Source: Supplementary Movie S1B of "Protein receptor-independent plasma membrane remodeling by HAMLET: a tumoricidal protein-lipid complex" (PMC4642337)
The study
HAMLET is a complex of partially unfolded human alpha-lactalbumin and oleic acid that kills tumour cells. The authors ask how it acts on lipid membranes, using artificial vesicles, lung carcinoma cells and healthy airway cells.

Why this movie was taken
It is one of three movies (S1A-C) of a population of giant unilamellar vesicles given HAMLET. There are no cells, membrane proteins or cytosol. The vesicles are made of one phospholipid, POPC, with 1-2 mol% of the fluorescent lipid Rho-DOPE, so red reports membrane lipid. They were formed in 300 mM sucrose and sit in an osmotically balanced glucose bath. HAMLET was used at 30-200 µM; the exact dose here is not stated, nor is the delay between addition and the first frame. Single panel, spinning disc confocal fluorescence, 400 frames. The printed clock runs from 00:00:00 to 00:04:23, read as h:min:s, so about 0.66 s per frame. A scale bar is drawn but its length is not given.

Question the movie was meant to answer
What, if anything, happens to protein-free lipid vesicles over time in the presence of HAMLET, and do all the vesicles behave alike?

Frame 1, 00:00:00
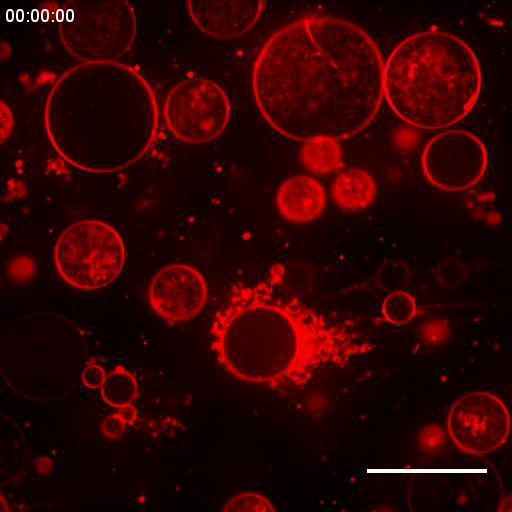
Each giant vesicle here is a closed, fluid POPC bilayer around sugar solution, with Rho-DOPE marking where the lipid is. A bilayer like this stretches only a few percent before rupturing, so its shape depends on how much area it has for its enclosed volume, on its tension, and on any difference in area between its two leaflets. With sugars balanced and no proteins or cytoskeleton, a vesicle should simply stay round or flicker gently. The experiment asks whether HAMLET, which could deliver oleic acid and partially unfolded protein into the outer leaflet, is enough to upset that balance.

The population is already mixed. Several vesicles are smooth, taut spheres with lipid-poor lumens, while others hold lipid inside as mottled material, and the large upper one contains a curved, tubule-like strand. One vesicle near the centre carries a dense fringe of small vesicle-like or tubular membrane, thickest on one side, yet its rim remains round and closed. Its bilayer probably holds or has gained excess area that bulges outward. HAMLET may have caused this before filming began, but nested vesicles and attached lipid are also common leftovers of vesicle formation, so only change over time can separate the two.

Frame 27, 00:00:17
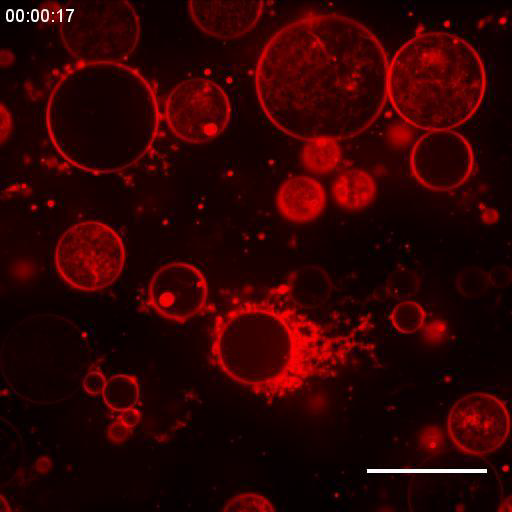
One vesicle, the neighbour on the far side of the fringe's thick face, has reorganised its internal lipid within about 10 s. Its mottled lumen cleared between roughly 8 and 14 s while a bright patch at its wall grew into a compact, lipid-rich sphere, so part of the mottled lipid was probably gathered into that sphere. Its rim stayed closed and its diameter grew by about 4%, as expected if some internal membrane also joined the wall, though a small vertical shift would look similar. Small membrane pieces now sit just outside it. No pore is visible, and some lipid may simply have left the focal plane. The smaller upper-left vesicle held a compact sphere from the start; it has become brighter, without comparable clearing.

The fringed vesicle's outgrowth loosened into a more open, branching network, as expected of fluid, low-tension membrane, while its round body narrowed by only about 2%. Most other vesicles kept their shape, so the response is uneven. Without a HAMLET-free control, its cause remains open.

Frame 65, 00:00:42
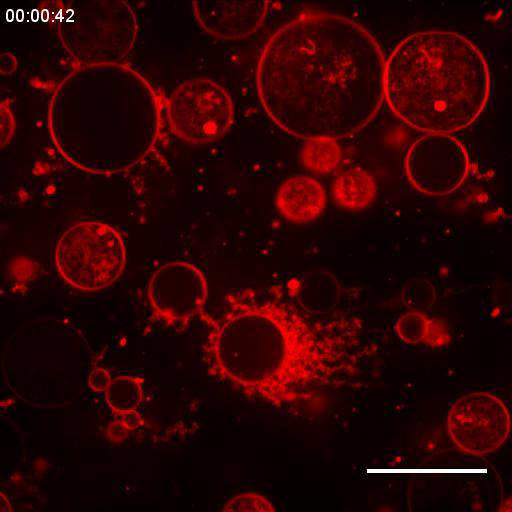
The fringed vesicle now seems to be paying for its outgrowth: its round body narrowed steadily by roughly 6%, while the fringe stayed dense and several neighbours kept their diameter. Bilayer is probably flowing from the body into thin external tubules or buds. Because these enclose little volume, some interior solution must also have leaked out; HAMLET makes small loaded vesicles leak (PMC2826418), although leakage is not imaged here.

Its neighbour's compact lipid sphere reached the wall by 21 s and stayed there until about 35 s, then flattened by 38 s as a tuft of membrane grew just outside the contact site. The sphere may have fused with or crossed the wall and unfolded outward; drifting out of focus remains possible. The upper-right vesicle widened by about 7% and gained a compact sphere between 38 and 42 s. Its wall may be slack enough to flatten, perhaps from taking up internal membrane, or it may have moved vertically. The large vesicle beside it gathered mottled lipid into a cluster. Reorganisation is therefore spreading, but out of step between vesicles.

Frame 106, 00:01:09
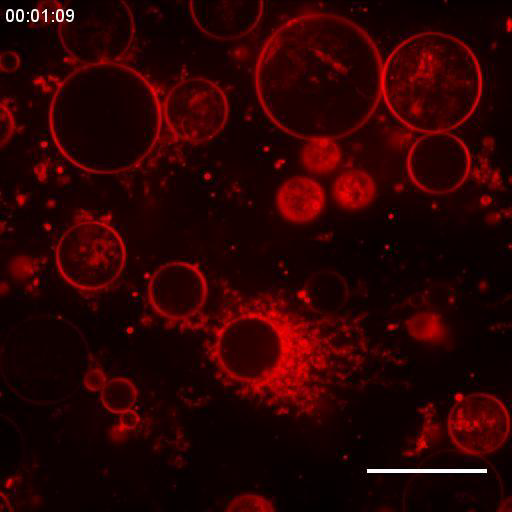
Two lipid-filled vesicles lose their round outlines within seconds of each other, so their membranes are probably slack. The upper-right vesicle was widest, about 9% above its first diameter, at 0:53; its wall dented at 0:49–0:52 and again at 0:57–1:00, beside bright internal strands. The smaller upper-left vesicle was buckled from about 0:47 to 0:56. Both are round again by 1:09, the upper-right one is narrowing back, and both lumens are losing lipid. Internal membrane joining the wall would add area, which folding into tubules could then remove; flattening or vertical movement could contribute.

The fringed vesicle keeps losing its round body, narrowing by roughly another 7% while its fringe spreads into looser strands and the large, empty-lumened upper-left vesicle holds its size. This strengthens the idea that bilayer is moving into outgrowths while contents leak.

Tufts appeared outside the mid-left vesicle by 46 s, and its lumen later partly cleared, as did the largest vesicle's. The small vesicle right of the fringe drifts against an out-of-focus, lipid-filled neighbour until the two overlap.

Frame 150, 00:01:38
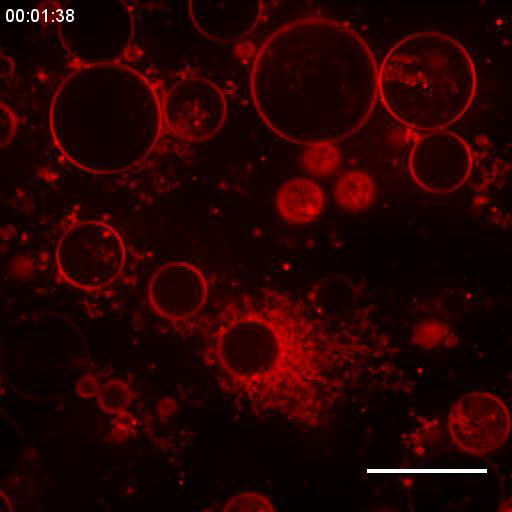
The fringed vesicle is still giving up its body: it narrows by roughly another 7% while the fringe reaches farther into the bath as fine, open strands. Since the start, a sphere would have lost about 35% of its area and half its volume. That is far more than tension changes alone allow. Allowing for bleaching, judged from other rims, the fringe has gained roughly a third in lipid signal, so bilayer is probably moving into the outgrowth while contents leak. The empty-lumened large vesicle keeps its diameter, which argues against a general osmotic shrinkage.

The mid-left vesicle now resembles the fringed vesicle's neighbour earlier. Its tangled internal lipid thins mainly between about 1:18 and 1:38, leaving compact bodies near its wall, with the rim closed and the diameter unchanged. Clumps persist outside, but no transfer across the wall is visible. The largest vesicle's haze and strands also fade, though movement out of focus may contribute. The upper-right vesicle gathers its lipid against one side and narrows about 3%, back to its first diameter, so its temporary slack has gone.

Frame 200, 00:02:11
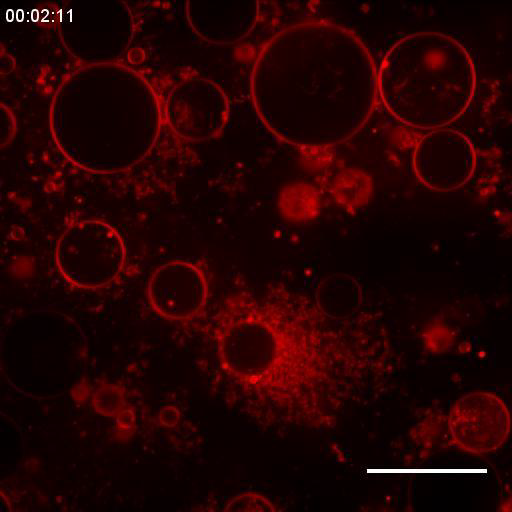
The fringed vesicle is still converting body into outgrowth: its round part narrows by roughly another 6%, and its fringe becomes a looser, finer haze. Its cumulative loss is now near 45% of a sphere's area and 60% of its volume, while the empty-lumened upper-left vesicle holds its size. The rim stays closed, so leakage is probably slow or through brief pores.

The upper-right vesicle continues to clear its lumen. Its wall-side lipid breaks into spots and shifting strands, and by 2:11 only scattered fragments, a bright patch at the wall and a blurred compact body remain. Its diameter is unchanged, so lipid was probably gathered into these or absorbed by the wall, though focus may contribute.

Among the three small lipid-filled vesicles, the uppermost loses its clear round outline by 2:00, the right-hand one turns ragged from about 1:52, and fine membrane strands appear between them by 2:11. They may be starting to bud or unravel, or shifting vertically. The fringed vesicle's neighbour contains a small compact body from 1:43, but much fainter than its earlier sphere, so it need not be the same lipid.

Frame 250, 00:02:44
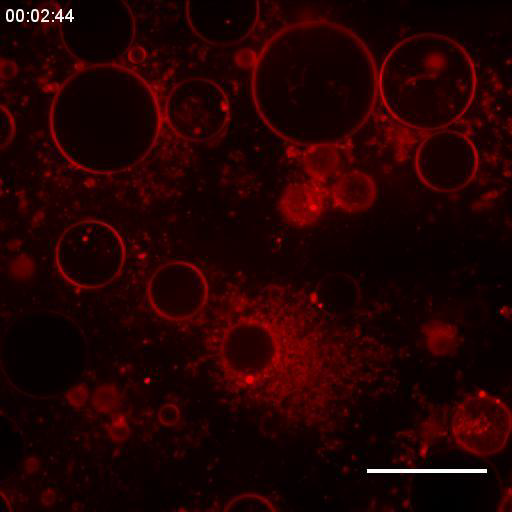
The fringed vesicle is shrinking more slowly: its body narrows by roughly 4%, less than in each of the previous three intervals, while its fringe thins to a paler haze and fine strands radiate from its formerly sparser side from about 2:27. Transfer of bilayer into the outgrowth has probably slowed as the body's excess area ran down or tension rose, leaving existing tubules to spread through the bath.

The upper-right vesicle keeps its diameter but still holds unabsorbed lipid: a straight strand appears in its lumen by 2:22, and a curved, beaded one by 2:39. These are probably flexible tubules swinging through the focal plane, so part of its earlier clearing was likely movement out of view.

The three small lipid-filled vesicles diverge. The right-hand one is round with a largely cleared lumen by 2:44 and the uppermost regains a faint ring, while the left-hand one stays ragged and membrane strands crowd the space between them. Meanwhile the lower-right vesicle becomes slightly angular from about 2:34, with bright spots on its wall and internal lipid gathered into a cluster. Its membrane is probably slack and may be starting to remodel.

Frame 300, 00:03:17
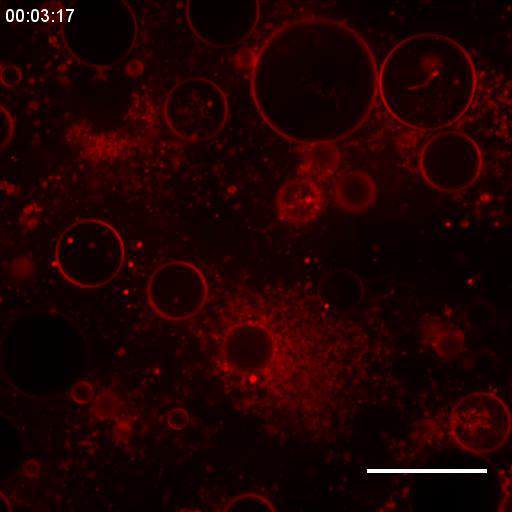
The large, empty-lumened upper-left vesicle has failed catastrophically. It was still round and within 1% of its first diameter at 3:08, but 0.7 s later, at 3:09, its rim was gone, leaving a dense crescent of crumpled lipid along one side of its former wall. The space it had enclosed stayed dark and nearly free of lipid for several seconds, and by 3:17 the crescent had loosened into a granular, net-like cloud. A pore probably opened and widened faster than it could reseal, so the wall retracted to one side and the remnant then spread as tubules or small vesicles. Sideways drift would not leave such a remnant, though the pore itself was not caught. HAMLET could have weakened the bilayer without changing its shape.

The fringed vesicle keeps narrowing slowly, by roughly 5%. In the upper-right vesicle, an internal strand with a bright end straightens and bends within seconds, supporting a flexible tubule. The lower-right vesicle is round again, so any slackness there was temporary.

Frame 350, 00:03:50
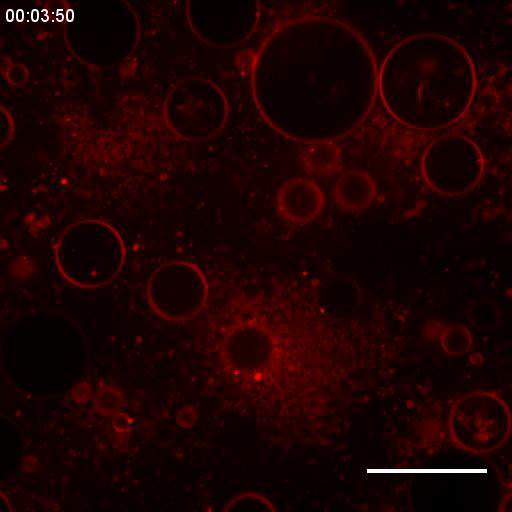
The ruptured upper-left vesicle does not reseal. Its crumpled crescent loosens steadily, becoming a thin, net-like haze by about 3:39 that also extends into the space its lumen occupied. The bilayer has probably broken up into fine tubules or small vesicles that diffuse apart. A torn POPC sheet would normally close up to hide its edges, so HAMLET may be stabilising highly curved membrane, but this movie cannot show that.

The fringed vesicle's body stays nearly the same size. Its rim blurs into strands radiating all round, so tubules may now cover more of its surface, or its focal level may have shifted.

The lower-left of the three small vesicles draws its tangled lipid into a compact lump by about 3:42, which is gone from view by 3:50, leaving a clear lumen and a closed rim. Absorption by the wall, release or movement out of focus could each explain this. The small vesicle right of the fringe is again a separate closed ring, with its lipid-rich neighbour on the other side, so the two had overlapped by drifting. Most larger vesicles remain round and intact.

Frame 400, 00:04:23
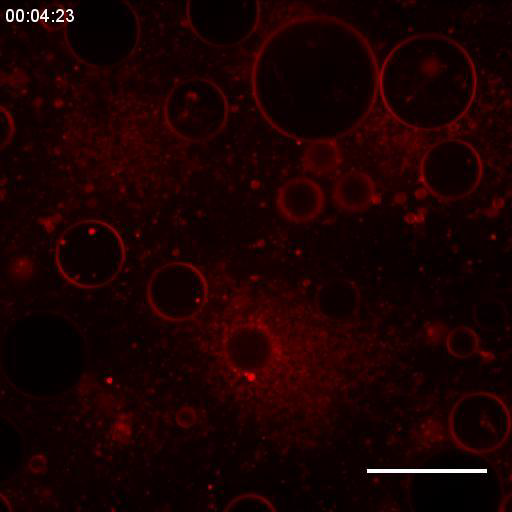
The ruptured upper-left vesicle is now dispersing without reforming: its net-like remnant grows fainter and wider until only a sparse haze remains. No large closed vesicle emerges from it, consistent with fine tubules or small vesicles diffusing apart, though bleaching may add to the fading. The fringed vesicle is near a standstill. Its body narrows by no more than about 3% inside a paler but persistent halo, so bilayer transfer has probably almost stopped.

The intact vesicles still hold mobile lipid. In the mid-left one, compact bodies wander between the base, the middle and the upper wall without visibly merging with it, so its earlier clearing was not complete absorption or release. The lower-right vesicle clears throughout this interval, faster than bleaching explains: its tangle breaks into separate loops and small vesicle-like rings by about 4:07, and only a small strand is left at 4:23, at unchanged diameter. Absorption, release or movement out of focus could explain this.

Over the movie, protein-free vesicles followed different courses: prolonged shrinkage with outgrowth, sudden rupture, temporary buckling, internal rearrangement or little change. Without a HAMLET-free control, the movie alone cannot assign these to HAMLET.

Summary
Each vesicle is a closed, fluid POPC bilayer whose shape depends on membrane area, enclosed volume and tension; any remodelling must come from lipid, added HAMLET or external forces. At 0:00 many vesicles already held internal lipid, and one carried a dense outer fringe. The fringed vesicle's body narrowed fastest until about 2:11, then more slowly, nearly stopping after 3:17. End to end it lost about 35% of its diameter, so a sphere would lose nearly 60% of its area and over 70% of its volume. Its fringe meanwhile spread and, allowing for bleaching, gained roughly a third in lipid signal by 1:38. Bilayer probably flowed into external tubules or small vesicles while contents leaked.

Other vesicles lost internal lipid at different times, from 8–14 s in the fringed vesicle's neighbour to the last minute in the lower-right one, with closed rims. Two of them buckled and became round again around 0:47–1:00. The large upper-left vesicle stayed round and unshrunken until 3:08, ruptured within 0.7 s, and dispersed without resealing by 4:23.

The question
The movie answers this partly. Protein-free vesicles can remodel extensively, and they do not behave alike. Comparing 0:00, 0:42, 2:11 and 3:17 shows one vesicle shrinking as its outgrowth spreads; comparing 3:08 with 3:09 shows another lost by rupture. The frames from 0:00 to 4:23 show a shared trend, internal lipid clearing, while most larger vesicles stay closed. No cells or membrane proteins are needed for these changes. The companion movies S1A and S1C also show vesicles shrinking as membrane fringes spread from them. Whether HAMLET is the cause cannot be settled here: there is no untreated control, the dose and delay are unknown, and the fringe predates filming. Other work supports it: HAMLET made lipid vesicles leak and deform, whereas egg-lipid vesicles without it stayed unchanged for an hour, and neither the protein nor oleic acid alone disrupted vesicles (PMC2826418). Vesicles in companion movie S2, whose treatment is not given here, kept their size for over four minutes of imaging, so imaging alone is a weaker explanation, if illumination matched. Focus changes and bleaching limit claims about lipid transfer, but one common focus drift cannot explain the shrinkage, because other vesicles kept their diameter.

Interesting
1. Lumens cleared in most lipid-filled vesicles, and some slackened around that time: the upper-right one widened by 9%, then it and the small upper-left one buckled from about 0:47 as their lumens began to empty. The fringed vesicle's neighbour ended about 10% wider. Internal membrane joining the wall would add such area, but vertical movement could mimic the widening. I am confident of the loss from view and the buckling, not of the route. Confocal stacks with differently labelled inner and outer membranes, with and without HAMLET, would test it.

2. The ruptured vesicle had a clear lumen, whereas several lipid-filled ones survived. Stored membrane might buffer tension. This is speculative: it is one rupture, and the clear-lumened vesicle on the far right survived. Micropipette aspiration and rupture counts, scored by initial internal lipid, would test it.

3. The bath became hazy with lipid, yet the faintly labelled lower-left vesicle's lumen kept darkening from 2:11 to 4:23, while the bath beside it changed little. Its bilayer probably still excludes lipid particles, though out-of-focus light complicates this, and small solutes might pass. I am moderately sure. Dyes of graded size in the bath would measure any pores.

